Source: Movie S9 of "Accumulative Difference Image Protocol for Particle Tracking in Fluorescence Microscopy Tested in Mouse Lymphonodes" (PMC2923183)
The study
The authors develop a particle tracking program for noisy fluorescence images that assumes only target size, not type of motion. They test it on lipid nanoparticles in cells and on lymphocytes in lymph nodes.

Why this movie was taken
It is a test case for cell tracking. Labelled lymphocytes (NK or T cells; which is not stated here) were injected into BALB/c mice whose dendritic cells express GFP. About 24 h later a lymph node was removed, kept at 37°C in oxygenated solution and imaged by two-photon microscopy, 50 to 200 µm deep. Each frame is a 2D projection of a volume (10 planes, 5 µm apart). Grays are inverted: fluorescence is dark. The green line is the program's computed track, drawn over the images; dark to light green codes early to late time. There are 264 frames; volumes took 16 to 35 s and sessions typically 60 to 90 min, but this movie's exact interval is not given. The related figure's field is 230 × 230 µm. No printed clock or scale bar.

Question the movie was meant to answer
How does the tracked cell move over time, and how well does the computed track follow it?

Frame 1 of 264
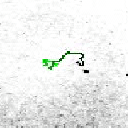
The system is a living lymph node, where lymphocytes crawl through tissue packed with other cells and meet antigen-presenting dendritic cells. In other two-photon studies, T cells in nodes move amoeboidly: actin pushes the front forward, myosin squeezes the rear, and the cell turns often, at 10 µm/min or more on average (PMC4865483). In similar explanted nodes, resting NK cells were also highly motile (PMC5009809), so speed alone is unlikely to identify the cell type. Such wandering lets a few cells sample many dendritic cells. Here, labelled NK or T cells had about 24 h to home to the node, and the movie asks how one of them moves and whether the software can follow it.

The full computed path is already drawn, so it forecasts movement rather than showing it. It predicts a tangled start, a directed run, then a second confined stretch, as if the cell alternates between travelling and local searching. The tracked lymphocyte is probably the fainter patch at the free tip of the early tangle, largely covered by the line. The compact, intense body just off the path is a separate cell, and another at the field's edge may be a third. The diffuse, grainy signal on one side could be dendritic-cell GFP, autofluorescence or noise. No dendritic cell outline is resolved, so contact cannot be judged.

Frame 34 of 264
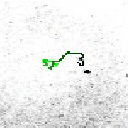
The tracked lymphocyte is crawling in loops within a small territory. Its signal leaves the free tip of the early tangle, crosses the base of the hook by about frame 17, climbs to the upper bend by about frame 31 and has just begun to slip back. That order matches the computed path. Movie S6, the same recording with the cell showing through its overlay, shows the same loop and a cell body that lengthens along the climb.

Net displacement is only about 8 µm if the field is about 230 µm, but the looping route is roughly 20 µm long. Over 33 volumes (about 9 to 19 min) that gives 1 to 2 µm/min along the path, well below typical T-cell speed. The cell is therefore confined more by turning than by standing still. Probably its front keeps re-forming in new directions, or adhesive contact holds it locally; neither is resolved.

The compact body stays in place. It could be an arrested or unhealthy lymphocyte; its slight elongation toward the edge object, only a few volumes old, is too brief to call crawling. The edge object is intense at first, fades for most of the interval and shows no clear travel.

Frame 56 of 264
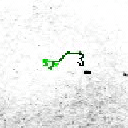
The tracked lymphocyte has worked its way out of its early confined patch and now lies where the hook meets the long straight run. It first lingers, slipping back a few micrometres until about frame 42, then climbs to the corner during the last dozen volumes. Its faint signal now shows just above the line at that corner. The net shift of about 10 µm over 22 volumes (about 6 to 13 min) gives 0.7 to 1.6 µm/min, and the route with its backward slip is about 15 µm, or 1.2 to 2.6 µm/min. This hesitation followed by steady advance would fit a front that collapses and then re-forms facing out of the patch, though polarity is unresolved.

The compact body keeps its rear in place, but its end facing the edge object has moved out by about 2 to 4 µm, and the longer shape has lasted through most of the interval. That suggests a live cell making a slow extension. The edge object has become stronger and reaches slightly farther into the field; it may be a second lymphocyte crawling in, or one rising into the imaged depth.

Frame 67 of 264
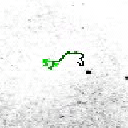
The tracked lymphocyte has left its confined patch and begun a directed run. Its faint signal, still mostly hidden by the line, stays near the corner at first, then advances along the straight segment in the computed order. It gains about 9 µm over 11 volumes (about 3 to 6 min), or 1.5 to 3 µm/min. That is no clear sprint compared with its earlier looping, but almost every micrometre now counts toward net travel. A more stable actin-rich front would explain this, though its polarity is unresolved.

The edge object also shifts by about 6 µm, mainly along the border. That favours a second motile lymphocyte, although it is not clearly crawling in. The diffuse tissue signal moves by less than 1 µm, so drift cannot explain either movement.

The compact body shortens near the end of the interval: its rear pulls in by about 3 µm while the end facing the edge object holds. Together with the earlier extension, this amounts to one slow, very small step, probably by rear retraction.

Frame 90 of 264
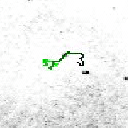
The tracked lymphocyte has paused, changed heading and begun a new stretch of travel. Its signal runs most of the straight segment, halts about 6 µm short of the far corner for roughly eight volumes (2 to 5 min, around frames 73 to 80), then rounds the corner and moves down the descending segment. It gains about 19 µm over 23 volumes (about 6 to 13 min), or 1.4 to 3 µm/min, in the computed order. This move-pause-turn pattern would fit the actin-rich front losing direction and re-forming facing another way, or the cell steering around an obstacle; neither is resolved.

The compact body holds still for most of the interval, then lengthens by 3 to 4 µm away from the edge object. The leading end advances about 6 to 7 µm and the other follows by about 3 µm, so this is a live lymphocyte and debris is unlikely. Slow tissue drift cannot produce this: the diffuse background shifts by only about 1 µm, and not in that direction.

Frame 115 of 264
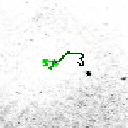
The tracked lymphocyte keeps crawling along the descending stretch without a long halt and is now entering the second confined patch. Its signal advances about 23 µm over 25 volumes (about 7 to 15 min), or 1.5 to 3.4 µm/min, in the computed order and along almost the shortest route. A front that keeps re-forming in much the same direction would explain this, though polarity is unresolved.

The compact lymphocyte abandons its protrusion. The end that pushed away from the edge cell reaches farthest around frame 93, then withdraws by about 7 µm, while the opposite end returns by about 3 µm. By frame 104 the cell is back where it was before the extension, then rests, rounded. A front that fails to adhere and is pulled back by cortical contraction would do this; no net crawling resulted.

The edge object retreats to the border, then moves inward and now lies wholly inside the field. It is probably a second lymphocyte crawling in. The diffuse background drifts slowly, by about 1 µm here and mainly at right angles to these movements, too little to explain them.

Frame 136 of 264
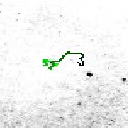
The tracked lymphocyte ends its directed run and pauses just inside the second confined patch. Its dark signal shifts about 6 to 7 µm early, stays in nearly the same place for about twelve volumes (3 to 7 min, around frames 121 to 132), then turns and starts to move deeper into the patch. Over 21 volumes (about 6 to 12 min), net progress falls to less than 1 µm/min. The cell may be held by adhesion or may have lost a stable actin-rich front before forming a new one. A dendritic-cell encounter is possible, but none is visible. The signal looks weaker at the end, but in Movie S6 of the same recording it stays strong, so the cell has slipped under the crowded line rather than out of the imaged depth.

The edge lymphocyte stops advancing and becomes a compact, stronger signal, so its inward crawl has not continued. Rounding during a pause, or moving further into the imaged volume, would explain this.

The compact body stays nearly in place while its outline varies. Its final stretch toward the edge cell, about 3 µm, is too brief to count as a new crawling step.

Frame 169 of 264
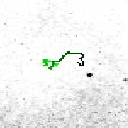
The tracked lymphocyte resumes crawling, reaches the lower tip of the second patch and then disappears from the imaged volume. After its pause it travels about 10 µm over 18 volumes (5 to 10 min), or 1 to 2 µm/min, to the tip by about frame 152. Its signal then falls away within about five volumes and is absent for the rest of the interval. Movie S6 of the same recording, where a cell under the overlay remains detectable, shows the same loss, so the line is not simply hiding it. The neighbouring compact cell stays fully intense, so bleaching is unlikely. Most probably the cell has crawled above or below the imaged planes. Directed movement within the patch and along the depth axis fits this better than shuffling in place.

The compact cell remains anchored, yet keeps a small extension, about 3 µm, on the side facing the edge cell. That stretch has now lasted, without the body following. It could be a stalled front or a trailing uropod; polarity is unresolved.

The edge lymphocyte weakens, with brief recovery, and slips back about 2 to 3 µm to reach the border again. It is probably leaving sideways or in depth, so its earlier entry was not sustained.

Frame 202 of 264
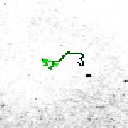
The tracked lymphocyte returns to the imaged volume on the far side of the second confined patch. No signal is found until about frame 182, when it reappears within two or three volumes at the lower far margin, some 10 µm from where it vanished. It then climbs along that side for about 8 µm to the upper far corner over 20 volumes (5 to 12 min), or 0.7 to 1.5 µm/min. Its absence, roughly 25 volumes (7 to 15 min) in all, is best explained by a detour through another depth, which projected images cannot follow. The computed path bridges this gap without a visible cell to support it. A front that keeps re-forming in new directions would explain the wandering; no dendritic cell partner is visible.

The compact lymphocyte withdraws its lasting extension by about 3 µm while the opposite side gains only about 1 µm, then settles into a shorter form. This suits a retracting uropod or an abandoned front, without real travel.

The edge lymphocyte remains at the border. Its shift of about 2 µm along the border is mostly tissue drift, since the diffuse background moves the same way by more than 1 µm.

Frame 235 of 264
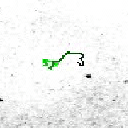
The tracked lymphocyte has reversed and crossed back through the second confined patch toward its entrance. Its dark signal leaves the far corner after frame 203, passes along the upper side, pauses briefly around the middle (about frames 212 to 217), then reaches the entrance by about frame 229 and stays there. That is about 23 µm over the 33 volumes (9 to 19 min), or 1.2 to 2.6 µm/min, nearly as fast as its directed run, so the patch contains real travel. The actin-rich front probably re-formed on the opposite side of the cell, or the cell retraced a stromal path; neither is resolved. Its signal has begun to weaken in the last few volumes.

Near the opposite border, a probable third lymphocyte intensifies, as if moving into the imaged depth. It travels about 10 µm over 12 volumes (about 3 to 7 min), then slows as it slips partly out of the field. The compact cell stays anchored while its signal softens, and the edge lymphocyte also softens slightly in place. Both shift by only 1 to 2 µm, as the tissue does, so drift cannot explain the other two cells' movement.

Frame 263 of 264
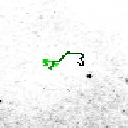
The tracked lymphocyte turns back into the second patch and then leaves the imaged depth again. It lingers at the entrance until about frame 237, moves a few micrometres inward while its signal falls, is only faint by about frame 242 and can no longer be found from about frame 251. In Movie S6 of the same recording, where a cell under the overlay remains detectable, it does not reappear up to frame 260, while the compact neighbour stays bright, so bleaching is unlikely. The cell's final position is therefore unknown. The computed path's latest part lies near the entrance, where the cell was last clear.

The compact lymphocyte stays anchored; it looks flattened for most of the interval and rounder at the end, a change of about 2 µm that could come from tilting in depth. Its final rise of about 2 µm is shared by the edge cell, so slight tissue movement may contribute. The third lymphocyte hovers at the border, comes slightly back in, and is almost out of the field at the end.

Overall, the tracked cell alternates confined looping with one directed run at about 1.5 to 3 µm/min, and twice passes out of depth. That is slow for a T cell, but does not establish NK identity. The track follows the visible cell closely and in order.

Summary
In a living lymph node, labelled lymphocytes probably crawl by cycles of actin-driven front extension and myosin-driven rear retraction; neither was imaged. At 16 to 35 s per volume, the movie spans about 70 to 153 min. The tracked cell first looped in a small territory, then began a directed run by frame 67 (18 to 38 min). It entered a second confined patch around frame 115 (30 to 66 min), paused, reached the patch's lower tip by frame 152, and vanished for about 25 volumes (7 to 15 min), probably into another depth. It reappeared on the far side around frame 182, climbed to the far corner by frame 202 (54 to 117 min), then crossed back to the entrance by frame 229. Its signal was lost again between about frames 241 and 251.

A compact neighbour changed shape but travelled little. An edge cell entered and withdrew, and a third hovered near the opposite border. The diffuse background, the compact cell and the edge cell all drifted the same way by about 9 to 12 µm over the movie, so the tissue moved slowly. This is about 1 µm per 15 to 30 volumes, too slow to explain the tracked cell's run.

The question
The movie, with its companion Movie S6, answers this well in two dimensions. The cell moves intermittently. From frame 1 to 67 its straight-line speed is 0.5 to 1.1 µm/min, but along its looping route it is about 1.2 to 2.6 µm/min. From 67 to 115 straight-line speed is 1.5 to 3.2 µm/min, and from 202 to 235 it is 1.2 to 2.6 µm/min. The confined stretches therefore reflect turning, pausing and excursions in depth more than very slow crawling. These values assume a square field of about 230 µm. Cells look flattened along one axis here but nearly round in Movie S6, so distances along that axis could be up to about twice as large; the fastest stretch would then still be below 5 µm/min.

Movie S6 shows the same recording with the cell detectable through its overlay. Wherever the cell is visible it lies about 1 µm (median) from the path, and the path's time order agrees with the cell's. The path is not supported by a visible cell where it bridges the gap between about frames 157 and 181, or after the last loss. It does not record depth and is not corrected for drift.

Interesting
1. The tracked cell switches between confined looping and a directed run. This could be local searching or retention by adhesion or dendritic-cell contact, then release. I am confident of the switch but not of its cause. Imaging actin in the lymphocyte with resolved dendritic cells, and blocking integrins, would test it.

2. The tracked cell disappears at the lower tip of the second patch, reappears about 10 µm away, and later reverses across the patch (frames 152 to 229). It may follow a stromal path through depth, revisit a contact or simply re-form its front. I am confident of the reversal and fairly sure of the depth excursion; another labelled cell entering during the gap is not excluded. Labelled stroma and an unprojected 3D track would distinguish these.

3. The compact cell extends away from the edge cell and then withdraws completely (frames 85 to 104), ending where it began. Apart from a step of about 3 µm earlier, it moves only with the tissue. The authors call the second lymphocyte in Movie S6 immobile, and it is this cell. It may be held by adhesion, weakly polarised or in a poor state. A viability dye, a myosin inhibitor and integrin blockade would test this.

